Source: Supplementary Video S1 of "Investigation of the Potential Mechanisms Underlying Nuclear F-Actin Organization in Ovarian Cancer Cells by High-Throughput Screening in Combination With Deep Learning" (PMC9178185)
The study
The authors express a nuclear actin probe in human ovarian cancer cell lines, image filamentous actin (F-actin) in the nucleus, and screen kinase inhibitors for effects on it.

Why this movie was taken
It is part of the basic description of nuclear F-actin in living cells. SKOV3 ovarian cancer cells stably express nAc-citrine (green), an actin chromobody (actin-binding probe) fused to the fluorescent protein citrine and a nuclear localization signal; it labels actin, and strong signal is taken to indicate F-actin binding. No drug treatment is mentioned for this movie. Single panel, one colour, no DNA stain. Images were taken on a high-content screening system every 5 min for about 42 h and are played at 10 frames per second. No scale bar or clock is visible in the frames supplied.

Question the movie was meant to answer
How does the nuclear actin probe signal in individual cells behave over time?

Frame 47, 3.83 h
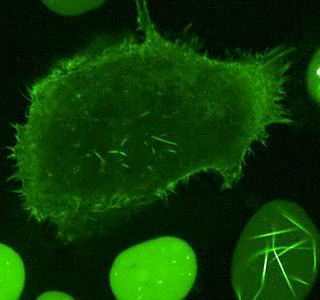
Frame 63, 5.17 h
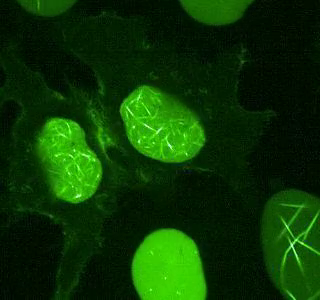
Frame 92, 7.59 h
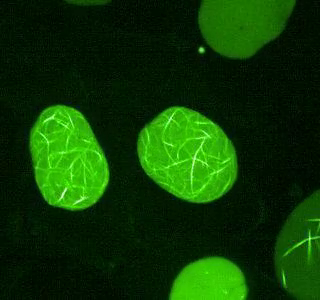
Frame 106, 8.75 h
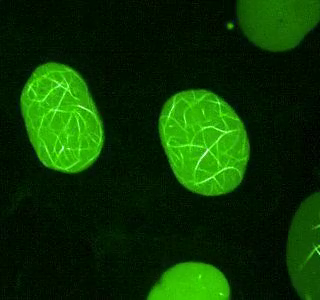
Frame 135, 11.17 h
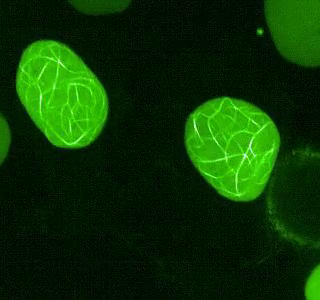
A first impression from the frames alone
Nuclear actin bundles outlive the nuclear permeability barrier by minutes, then vanish almost at once. Seen: in three cells nAc-citrine is already in the cytoplasm while bundles still hold their arrangement, and one frame later only short rods or bodies, or nothing, remain. Scaffolds visible for hours (over 30 h in the right daughter) are lost within about 5-10 min. Inference: bundles do not need a sealed envelope to stand, but do need something nuclear to persist. A cytoplasmic severing factor, dilution of actin or a cross-linker, or mitotic kinase activity could each act with a short lag. The short rods in the mother suggest severing into pieces and not only shortening from the ends. Probe binding alone clearly does not make filaments permanent.

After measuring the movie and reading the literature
Nuclear actin bundles briefly outlast the nuclear barrier
In six ovarian cancer cells whose nuclei began to leak, actin bundles inside the nucleus were still visible in at least one leaking frame (complete in four of the six) and were then lost within about 5-15 minutes.

When a cell divides its nuclear envelope opens. Here a nuclear actin probe leaking into the cytoplasm marks that moment. What the movies cannot test comes first: there is no envelope or DNA marker, no 3D, no second actin label, no perturbation, and one frame per 5 min. Cause is therefore open, and loss of signal is only inferred to be loss of F-actin.

The first reader's observation holds. Of six scorable breakdown events in three movies, four show a complete bundle network in a clearly leaking frame. Two are weaker: one cell is cut by the image edge, and in Video2 the leak is barely detectable while the network is complete. In all six, one frame later the network is gone or reduced to remnants. A seventh event was too faint to score.

In the mother, levels between bundles and in the cytoplasm go from 110/18 to 69/49 to 41/51 over frames 45-47; bundle signal goes 84,000, 91,000, 14,000, then 0 at 48. A neighbouring nucleus stays sharp. Her signal had dipped to 62,000-73,000 at 42-44 and recovered, probably focus.

In Video3 frame 205, nucleus and cytoplasm are equal (26/26), yet faint bundles lie on their former tracks (6.25 against rotated controls 3.60 +/- 0.47). This was measured in one of six cells. Total signal there is only 1.3-2 times the later floor, and the same placement test was negative for the mother's rods and for Video2.

The best reading is that built bundles can stand for minutes in an open nucleus and are then taken apart at mitotic entry. Probe dilution is the main rival: it fits the dimming in Video3, less well the undiminished mother network at 46 and the still-labelled cortex. Severing is not established, and a need for something nuclear cannot be separated from mitotic kinases. The 30-h life belongs to a rearranging network.

The source paper mentions longevity only; I found no description of loss at division in the passages, Figures 1 and 3 or Image1. Figure 2, Image2 and Image3 were not opened; their descriptions concern the screen and tissue. The nearest precedent is zebrafish embryos, where nuclear F-actin remains after envelope breakdown and disappears by metaphase. In U2OS, NLS-actin filaments were read as a mitotic block; here three of six bundle-bearing cells later appear as two daughters with bundles (supplied frames). What is left as new is the case: thick bundles in a cancer line.

Decisive test: 5-10 s 3D imaging with lamin and an independent actin label, beside laser rupture of interphase nuclei.

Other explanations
1. Probe dilution or competition: bundles persist but dim as nAc-citrine spreads to cytoplasmic actin. For: free probe in the nuclear area falls about 2.7-3.3-fold in the four measured cells, and Video3 bundles dim in place. Against: in the mother at 46 free signal is down to 69 with bundle signal undiminished (but probe exchange may lag); cortex and filopodia stay labelled while bundles are invisible; pieces shorten. Not excluded without a second actin label; about 15% as sole cause.
2. Focus: bundles leave the plane as the cell rounds. Against: neighbour nucleus stays sharp at 46-48, mother still spread with sharp edges, three movies agree. No z-stack, so not fully excluded; about 5%.
3. Mechanical dispersal by chromosomes or spindle. For: mother and Video2 remnants do not match old positions. Against: Video3 frame 205 remnants keep theirs. About 10%.
4. Disassembly begins before the leak. For: mother signal dips at 42-44. Against: it is back at 84,000-91,000 at 45-46, and Video3 is steady over 199-204 (13,900-17,300). About 5%.
5. Cytoplasmic severing factor, dilution of G-actin or cross-linker, or mitotic kinase: cannot be separated here.

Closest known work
Nearest, opened (passages): PMC10214854. In early zebrafish embryos nuclear F-actin (UtrCH-sfGFP) peaks at NEBD shown by dextran entry, remains near chromosomes, and disappears by metaphase, at 12.5-15 s sampling. Same: nuclear F-actin outlasts the barrier briefly and is then lost; their timing and barrier marker are better. Left as new here: thick, long-lived bundles in a somatic cancer line, keeping their arrangement in a leaking nucleus.
Opened (passages): PMC4110419. EYFP-NLS-actin in U2OS: no cell with nuclear filaments seen to pass mitosis (data not shown), read as a block; cofilin coats filaments. Differs: here 3 of 6 bundle-bearing cells are later seen as two daughters with bundles. Different cell line and probe, so not a contradiction.
Opened (passages): PMC5053997. Persistent nuclear filaments in disease models; no passage found on their fate at NEBD.
Abstract only: PMC5788506. Starfish oocyte nuclear-region F-actin network contracts by disassembly at meiosis.

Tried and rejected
Ridge-filter length failed in Videos 2 and 3 (near zero for visible bundles); replaced by a local-background filter. Whole-crop correlation for 46/47, 204/205 and 189/190 was dominated by cortex; replaced by a rotation-controlled test inside the nucleus. That test was positive for 45/46 and Video3 204/205, and negative for main 46/47 and Video2 189/190. Residual 'length' after Video3 frame 206 (111-141 px against 201 at 205) is mostly cortical or granular signal. Right-daughter segmentation merged with its sister or cut the nucleus. The first version said 8 searches; it was 7. It also said signal did not fall before the leak without the dip at 42-44.

